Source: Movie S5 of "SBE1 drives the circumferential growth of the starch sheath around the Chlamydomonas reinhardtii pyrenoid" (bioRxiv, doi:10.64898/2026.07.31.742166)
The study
The pyrenoid is a CO2-fixing compartment in the chloroplast that can be surrounded by a starch sheath. The authors film starch in living cells by confocal microscopy, and compare wild-type cells, a mutant in the gene for starch branching enzyme SBE1, and the mutant with the gene put back.

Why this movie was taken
It is an expanded view of many sbe1 mutant cells, grown in minimal medium at high CO2 (3%) and moved to air-level CO2 (0.04%) under an agarose pad in continuous light. Green is STA2-mCherry, a starch granule marker; magenta is chlorophyll autofluorescence. Single panel in three parts: a scroll through the z-stack at 0 min (0.3 µm steps), then a time course of maximum projections every 20 min, then a z-scroll at 240 min. Changes during the scrolls are changes of depth, not time. Scale bar 10 µm.

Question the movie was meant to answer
In cells with the SBE1 gene disrupted, what happens to the number, size, shape and position of starch granules during the 4 h after the move to low CO2?

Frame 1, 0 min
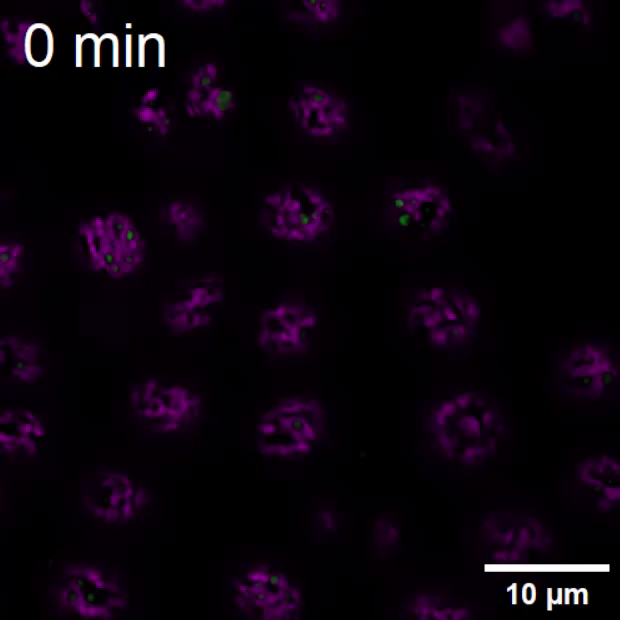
Each Chlamydomonas cell has one cup-shaped chloroplast, seen here by chlorophyll autofluorescence from its thylakoids. At the chloroplast's base sits the pyrenoid, a Rubisco condensate penetrated by thylakoid-derived tubules that deliver CO2. From other work, cells at high CO2 keep much of their starch as granules scattered in the stroma, whereas low CO2 induces the CO2-concentrating mechanism and starch plates form around the pyrenoid, probably slowing CO2 leakage. STA2 is the granule-bound starch synthase that makes amylose, so STA2-mCherry marks granules without directly measuring starch mass. SBE1 belongs to the enzymes that add α-1,6 branches to starch glucans. Its loss could alter how granules start, grow or take shape, although other branching enzymes may carry bulk synthesis: in acetate-grown cells, loss of the class 1 isoform BE1, probably this enzyme, left starch synthesis unaffected [PMC10264815]. The experiment asks what starch these cells build once CO2 falls.

At the start of that shift, the mutants already hold some starch: several cells contain a few small, separate STA2 spots, many lying in chlorophyll-poor gaps between thylakoids, as expected for stromal granules. One cell carries a much larger, diffuse patch, perhaps an outsized granule or poorly localised STA2. No clear starch ring around a pyrenoid is visible. This is a single optical section cutting cells at different levels, so cells without spots may hold granules elsewhere, and pyrenoids may lie outside the plane.

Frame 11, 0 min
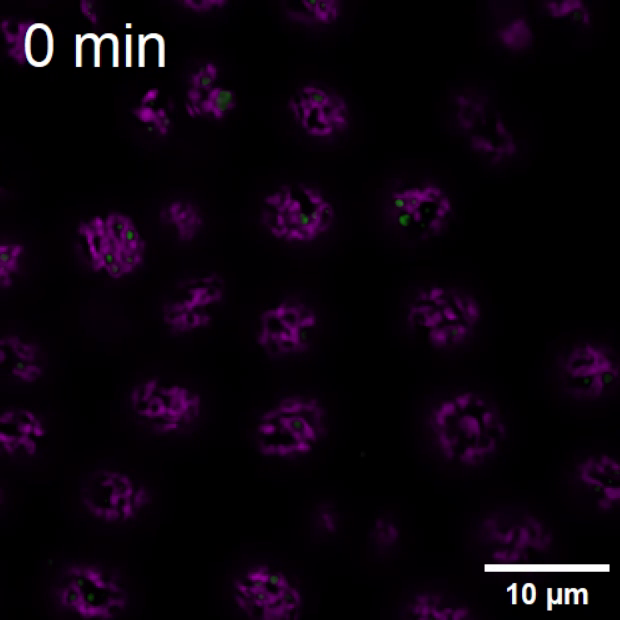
The mutant cells show no visible change: the same STA2-marked granules sit in the same gaps between thylakoids, and the chlorophyll pattern of each chloroplast is essentially unaltered. The clock still reads 0 min and the view has stayed at practically the same depth, so this says nothing yet about whether granules are stable, growing or being broken down.

The baseline is uneven from cell to cell. One chloroplast holds about five separate granules in this plane, while several neighbours show none or only a faint one. That spread could reflect real differences in starch reserves, for instance between cells at different stages of growth, or simply where this thin section cuts each cell. Other depths are needed to tell these apart and to find starch beside pyrenoids.

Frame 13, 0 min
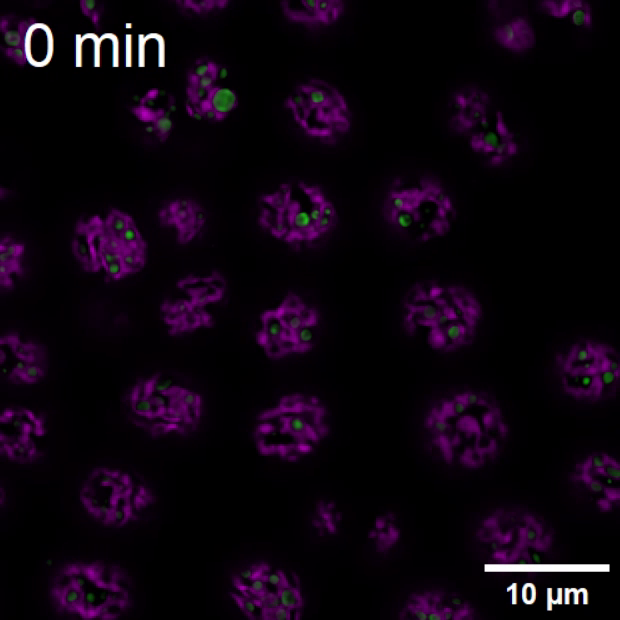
The mutants' starting starch is more widespread than the first plane suggested: at this different depth, most cells contain at least one STA2-marked granule. The clock still reads 0 min, so these granules were already there and have not formed or grown in response to low CO2. A mid-field cell that looked nearly empty now shows three, so part of the earlier cell-to-cell spread was sectioning. The large "diffuse patch" is now a compact, round body about 2 µm across, which favours an outsized granule over poorly localised STA2.

Most granules are separate and rounded, roughly 1 µm or less, and fit into gaps between thylakoids, as expected for stromal starch. Losing SBE1 therefore does not prevent granule formation at high CO2, probably because other branching enzymes contribute. Some granules look brighter toward one edge, perhaps reflecting uneven STA2 binding. No continuous starch ring is clear around a pyrenoid, though pyrenoids cannot be identified confidently from chlorophyll alone.

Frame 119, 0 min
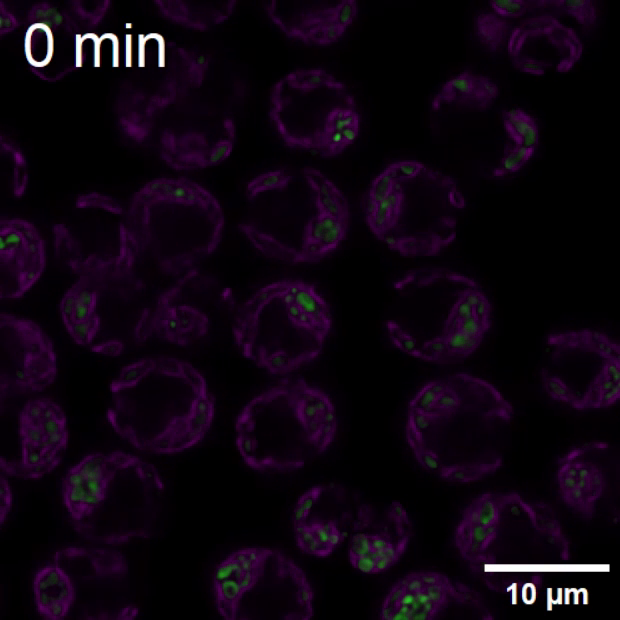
Before any low-CO2 response, the sbe1 cells already hold much of their starch at the thick base of the chloroplast. The clock is still at 0 min, so this is a deeper view of existing starch. Midway through the cells, the chloroplast is a thin-walled cup around a chlorophyll-free interior, which would hold the nucleus and cytosol. STA2-marked granules crowd its thickened side, with only a few in the thin lobes. This corrects the earlier impression of mainly scattered stromal granules, which came from sections near the cell surface.

In several cells, separate rounded or oval granules encircle a chlorophyll-poor centre, probably the pyrenoid, which has no marker here. They look like a ring of beads rather than a continuous sheath of curved plates, although one cell has a bright, bar-like profile. Many granules have STA2-rich rims, suggesting that the enzyme lies mainly near their surface. The dimmer signal in the deepest sections probably reflects imaging depth, not starch loss.

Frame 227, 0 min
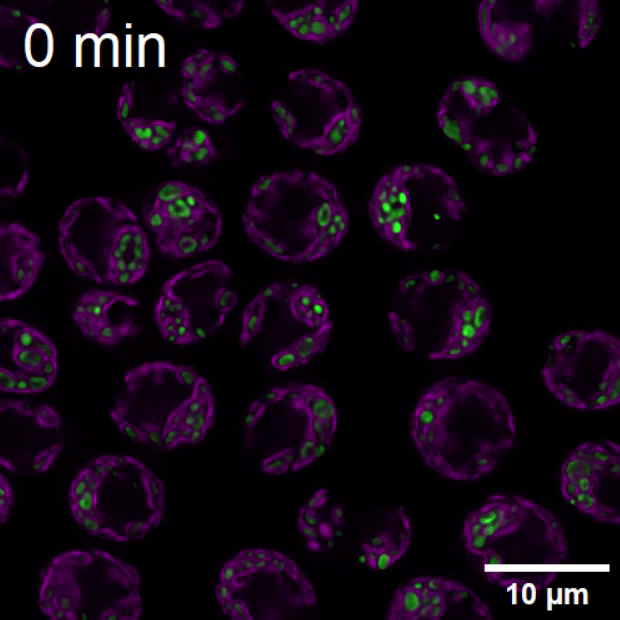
The mutants' starch has not changed: the clock still reads 0 min, and the scan has reached the far side of the cells and returned through them. STA2 and chlorophyll signals recover on the way back, so the dimness at the far side was optical, not starch loss or lasting bleaching.

These sections show the starting architecture better. In one cell at left, about eight separate granules form an oval ring around a chlorophyll-poor centre, probably a pyrenoid enclosed by rounded grains rather than close-fitting plates. Other cells hold larger granules with STA2-rich rims and dim cores, perhaps because STA2 sits mainly near the surface or cannot penetrate the dense interior. The bar- and crescent-shaped profiles seen at some depths may be the edges of such granules, though a few curved plates remain possible. So the sbe1 cells enter low CO2 with starch already near the probable pyrenoid, and stromal granules as well.

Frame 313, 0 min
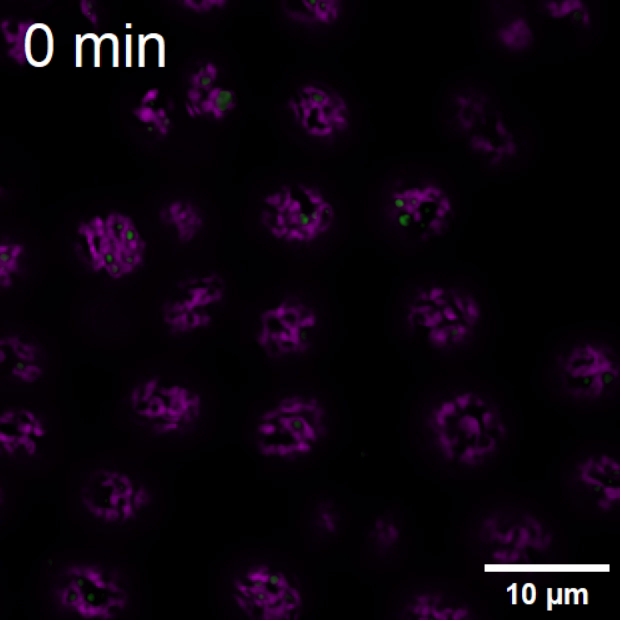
The mutants' starch has not changed: the clock still reads 0 min, and the scan has come back to the near surface of the cells. The same sparse granules seen at the start lie in the same places, so the apparent loss of starch is only the optical section leaving the granule-rich chloroplast base.

The path outward does support the idea of rounded grains. In one mid-field cell, a granule with an STA2-rich rim and dim core gives way, nearer the surface, to a smaller, filled spot, as expected if a rounded body coated with STA2 is cut first through its middle and then through its cap. The outsized granule likewise goes from a sharp, round profile to a dim patch at its edge.

At the surface, chlorophyll forms an open mesh, with thylakoids running between gaps, only a few of which hold starch. This three-dimensional baseline, not any single plane, is what the low-CO2 time course must be compared with.

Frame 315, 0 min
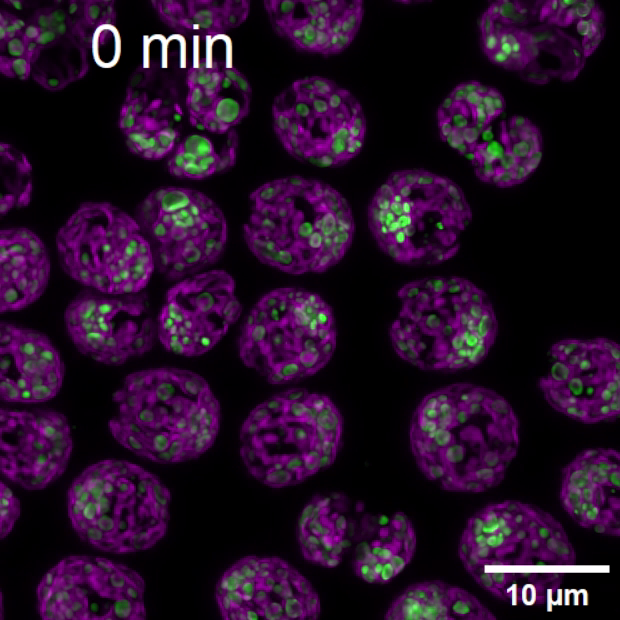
The mutants' starch has not increased: the clock still reads 0 min, and the movie has switched to maximum projections that collapse the scanned depth of each cell into one view. This shows each chloroplast's starting stock. Most sbe1 cells already hold many separate, rounded or oval granules, often about 20 or more that can be told apart, with others probably merged in the crowded clusters, so losing SBE1 clearly does not block granule initiation at high CO2.

The brightest STA2-marked granules crowd one side of many cells, probably around the pyrenoid at the chloroplast base, but dimmer ones are spread throughout the rest of the chloroplast. The earlier note that the lobes hold only a few granules therefore understated the stromal starch. Granules about 2 µm across occur in at least three cells, so the outsized granule was not unique; uneven granule growth is one possible cause.

Overlapping depths can make granules look clustered and hide a ring, so pyrenoid enclosure cannot be judged here. The 20-min series should be compared with this projection.

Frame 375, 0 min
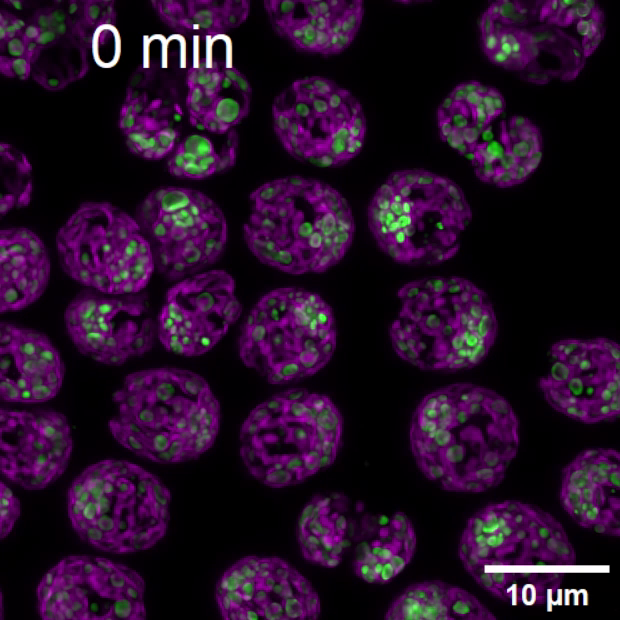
The mutants' starch has not changed: the clock still reads 0 min, and the same projection is being held, with every STA2-marked granule and chloroplast outline where it was. This says nothing about how stable the granules are, because no time has passed for the cells.

The held view does show that baseline STA2 signal and granule size vary independently. Some cells pack small, very bright granules at one side of the chloroplast, while neighbours hold granules of similar or larger size that are much dimmer. Different amounts of STA2-mCherry per cell or per granule could explain this, as could overlap in the projection, so brightness alone should not be read as starch mass. Two of the outsized granules lie in small cells grouped together, possibly recent daughters that inherited them at division, though no division is seen here. In the time course, granule number, outline and position will be safer guides than brightness.

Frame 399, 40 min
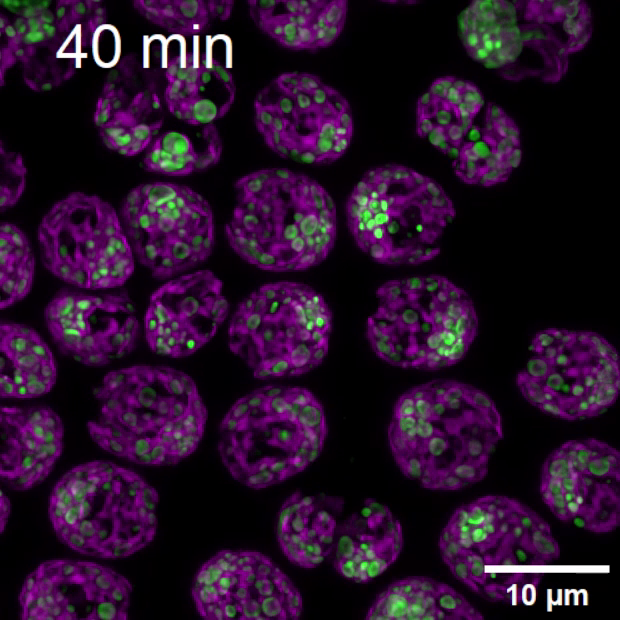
Forty minutes after CO2 fell, the sbe1 cells have largely kept the starch they started with while their chloroplasts expand. In isolated cells the chloroplast's projected area is already about 9% larger, probably through photosynthetic growth in the light, although flattening under the agarose could contribute. Individual granules can be followed by their neighbours: both outsized bodies in the small grouped cells remain about 2 µm across, and most clusters at the probable pyrenoid side still consist of separate, rounded grains. No wholesale loss of stromal granules or broad wave of new ones is evident, so early adjustment has not required rapid turnover of the stock.

Summed STA2 signal per cell rises by roughly 14% over the same period. That fits modest starch growth on existing grains, but more marker on the same starch would look the same. In other work, wild-type cells show a well-defined STA2 ring around the pyrenoid by 3 h at low CO2 [PMC13167743], so this may simply be early.

One cell in the upper-right group is an exception: diffuse STA2-channel signal rises by 20 min and more by 40, while chlorophyll fades. It is probably damaged or dying, with dispersed STA2 or autofluorescence, rather than making starch.

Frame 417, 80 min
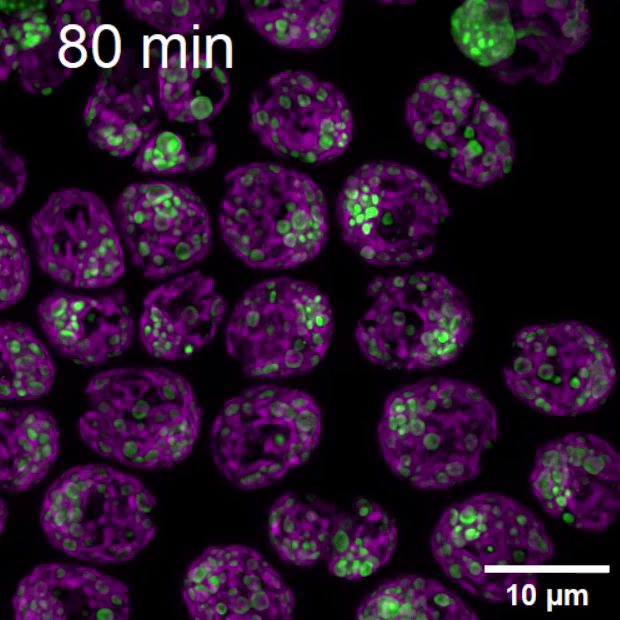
The sbe1 cells are still remodelling their starch only slightly 80 min into low CO2, with no visible conversion of grains into a sheath, even though their chloroplasts keep growing. Projected chloroplast area is now about 13% above the start and summed STA2 signal about 16% above. Neighbouring granules keep their arrangement well enough to be followed, and the clusters at the probable pyrenoid side remain separate, rounded bodies. In the mid-field cells, several small clustered grains look fuller or more distinct, and a ring-like grain becomes clearer beside the long-standing bar-shaped one. Slow growth by starch synthesis could explain this, but slight rotation or added STA2 on existing grains could too. Stromal granules persist alongside them, so starch has not been cleared from the lobes to supply the pyrenoid region.

The cups also begin to change: in a large cell toward the left, a notch opens in the chloroplast edge opposite its main granule cluster, as expected for the mouth of a cup whose base holds the pyrenoid.

By contrast, a few small spots within chlorophyll-poor cell interiors move or fade between time points. They may be mobile cytosolic bodies rather than starch, so they should not be counted as granules gained or lost.

The abnormal cell's diffuse signal continues to rise, supporting damage or death.

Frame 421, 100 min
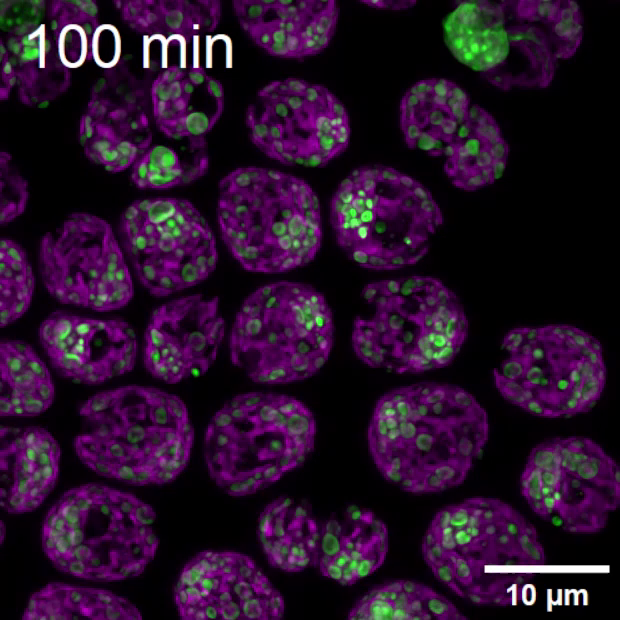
The sbe1 cells are still keeping and perhaps slowly enlarging existing granules at 100 min, rather than replacing them with a sheath. Most grains can be matched to their 80-min counterparts despite a field-wide shift. The clusters at the probable pyrenoid side remain rounded and separate, and stromal granules persist.

The clearest change is in the cell just below the small grouped cells: an oval granule about 2 µm long now has a sharper outline, with a thick STA2-rich rim brighter on one side. Growth or added STA2 is possible, but the cell's other grains and chlorophyll gaps have also shifted, so rotation probably contributes. Its uneven rim shows how a rounded granule could give a bar or crescent profile from another angle, which weakens the case for true plates there.

Small STA2-channel spots in the cell interiors continue to move. One bright spot now lies just outside the chlorophyll outline of its cell, supporting the idea that some such bodies are not chloroplast starch.

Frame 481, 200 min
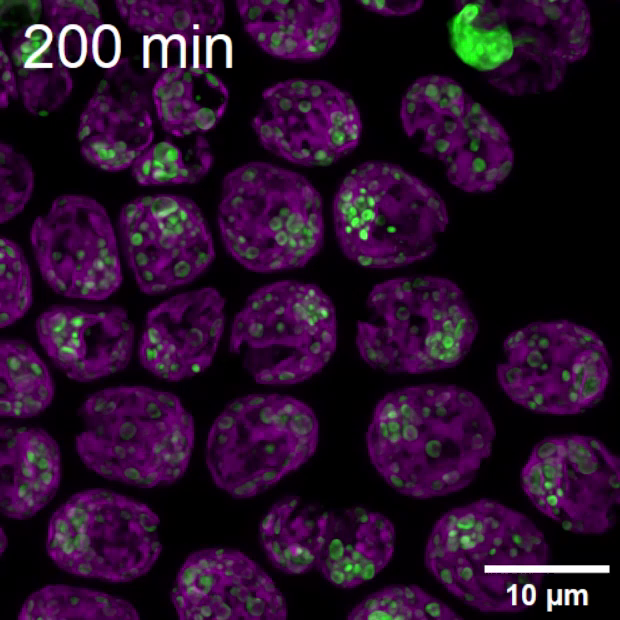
The sbe1 cells still have not rebuilt their starch as a visibly continuous sheath after 200 min of low CO2, although wild-type cells have a well-defined STA2 ring by about 3 h in other work [PMC13167743]. The recognisable clusters at the probable pyrenoid side remain mostly separate rounded grains. A few elongated profiles, clearest in the right-hand cell where they outline an oval, could be flattened grains or short plates around the pyrenoid. They did not appear suddenly, since the same oval is already visible by about 120 to 140 min.

The thylakoid system changes more. Chlorophyll becomes steadily smoother from about 120 min, with fewer gaps, while the chloroplasts have almost stopped expanding. Most stromal granules are still there: isolated cells keep about 20 distinguishable granules, within a few of the count at 100 min, although summed STA2 signal falls by roughly 16%. Thylakoid growth or rearrangement could fill the gaps without starch loss. Fading STA2-mCherry, or partial starch breakdown, could explain the dimmer granules. A chlorophyll-poor cleft has opened in one mid-field cell, growing from about 160 min, probably through rotation or reshaping of its cup.

The outsized granule in the small upper cell is dimmer but similar in size, so marker loss does not necessarily mean starch loss. The abnormal cell's intense signal has condensed into a crescent, further supporting death.

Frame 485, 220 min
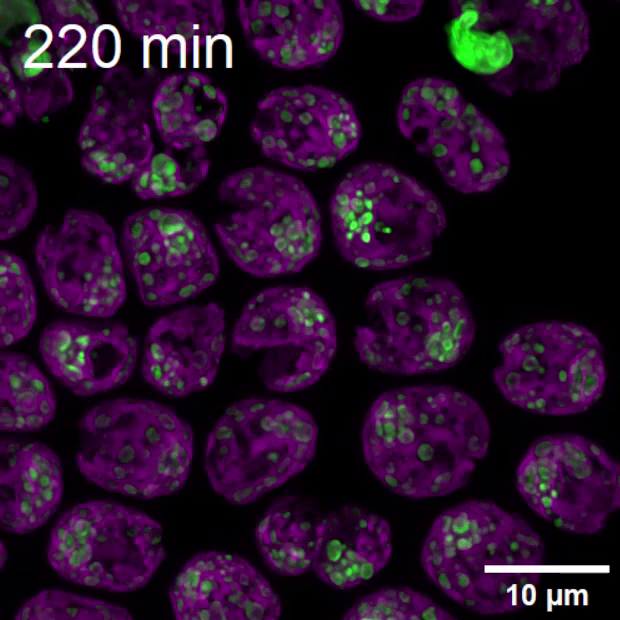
The sbe1 cells are still holding their starch as separate grains at 220 min. Most clusters at the probable pyrenoid side match those at 200 min grain for grain, and the elongated profiles in the right-hand cell still outline an oval without closing into a sheath.

The chloroplasts themselves change more. The cleft in one mid-field cell widens until its cup looks C-shaped, and a notch opens in the cell above it. Their starch clusters barely shift, so the lobes probably moved apart, with less whole-cell rotation than suggested at 200 min. In several cells the main cluster lies roughly opposite the opening, supporting its place at the chloroplast base, where the pyrenoid sits.

In the cell below the small grouped cells, a granule that looked round at 200 min now looks narrow and oval. Such a change in 20 min is more likely a flattened, lens-like grain turning than starch remodelling, so some bars may be grains seen edge-on.

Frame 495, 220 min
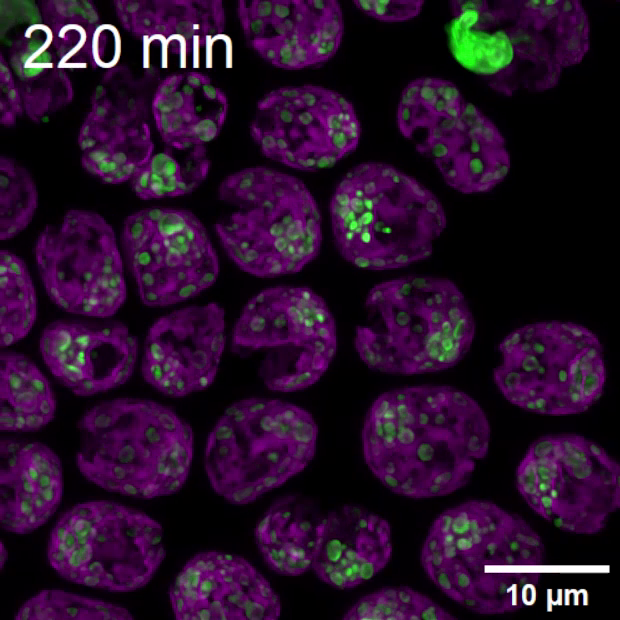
The mutants' starch has not changed: the clock still reads 220 min and the same projection is held, so this is no evidence that the granules are stable.

The held view does add support for flattened, lens-like grains. In several chloroplasts, including the C-shaped cup and the two cells below it, STA2-marked grains at the margin tend to look narrow and run along the chloroplast edge, while many over the middle look round with a rim. Discs lying parallel to the chloroplast surface would look like this, edge-on at the margin and face-on in the middle. Growth squeezed between thylakoid layers, or between thylakoids and the envelope, could flatten them, though a projection cannot prove their shape.

The clusters at the probable pyrenoid side mix round grains with a few bars, so some short plates there remain possible. Only optical sections can show whether they enclose the pyrenoid.

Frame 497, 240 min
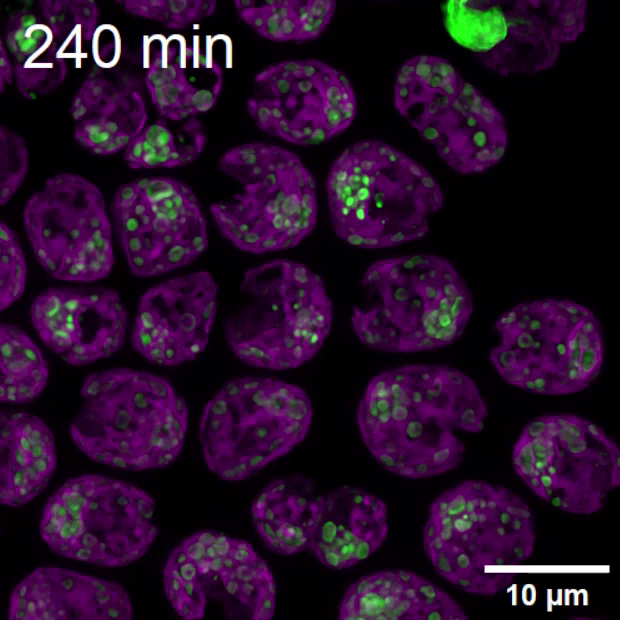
After 4 h at low CO2, the sbe1 cells still keep most of their starch as separate rounded grains. Most clusters at the probable pyrenoid side match those at 220 min, and the elongated profiles in the right-hand cell still outline an oval without visibly closing. Neither a broad wave of new granules nor wholesale loss is apparent, although summed STA2 signal has slipped a little below its starting level in most isolated cells. Chloroplast area stays about 12% above the start.

The chloroplasts reshape faster than their starch. The opening widens in the cell above the C-shaped one, a notch deepens in a large lower cell, and a cell near the bottom now shows a wide gap. In all three, the main granules lie roughly opposite the opening, as expected for a cup with its pyrenoid at the base.

In the C-shaped cell the upper arm no longer looks the same, and the main granule cluster itself has moved by about 2 to 3 µm along the chloroplast. A retracting lobe alone would leave that cluster in place, so the cell or its whole cup has probably turned. The cell near the bottom also shows a rearranged granule pattern, so its gap may have rotated into view. Shifted granules here need not mean starch turnover.

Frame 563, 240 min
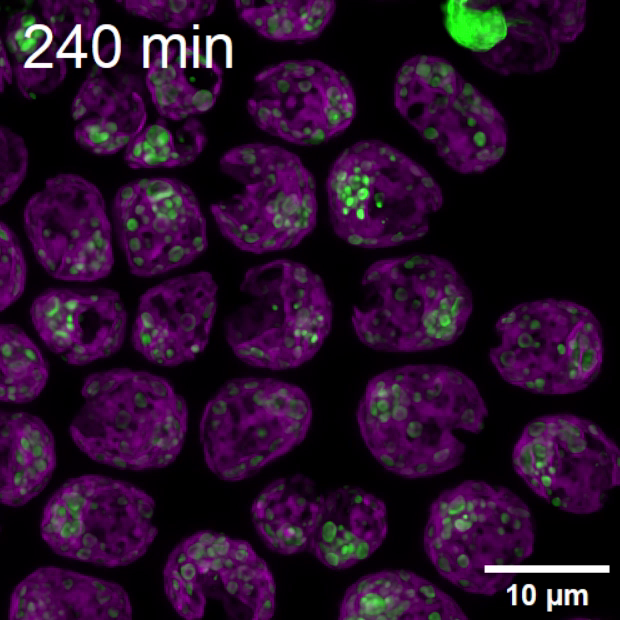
The mutants' starch has not changed: the clock still reads 240 min and the same projection is held, so no time has passed for the cells and this is no evidence of stable granules.

The held view refines one earlier point. In the C-shaped cell, dim chlorophyll still spans much of the apparent opening, so the chloroplast there may have thinned or turned rather than fully withdrawn its lobe.

It also shows that the endpoint is mixed. Most cells have clusters of separate rounded grains, but a cell near the left edge has several short, STA2-bright bars and arcs beside a round chlorophyll-free gap. These could be short plates or flattened grains seen edge-on. The gap is probably the cup's interior, with nucleus and cytosol, rather than a pyrenoid. Optical sections are needed to decide whether starch encloses the pyrenoid.

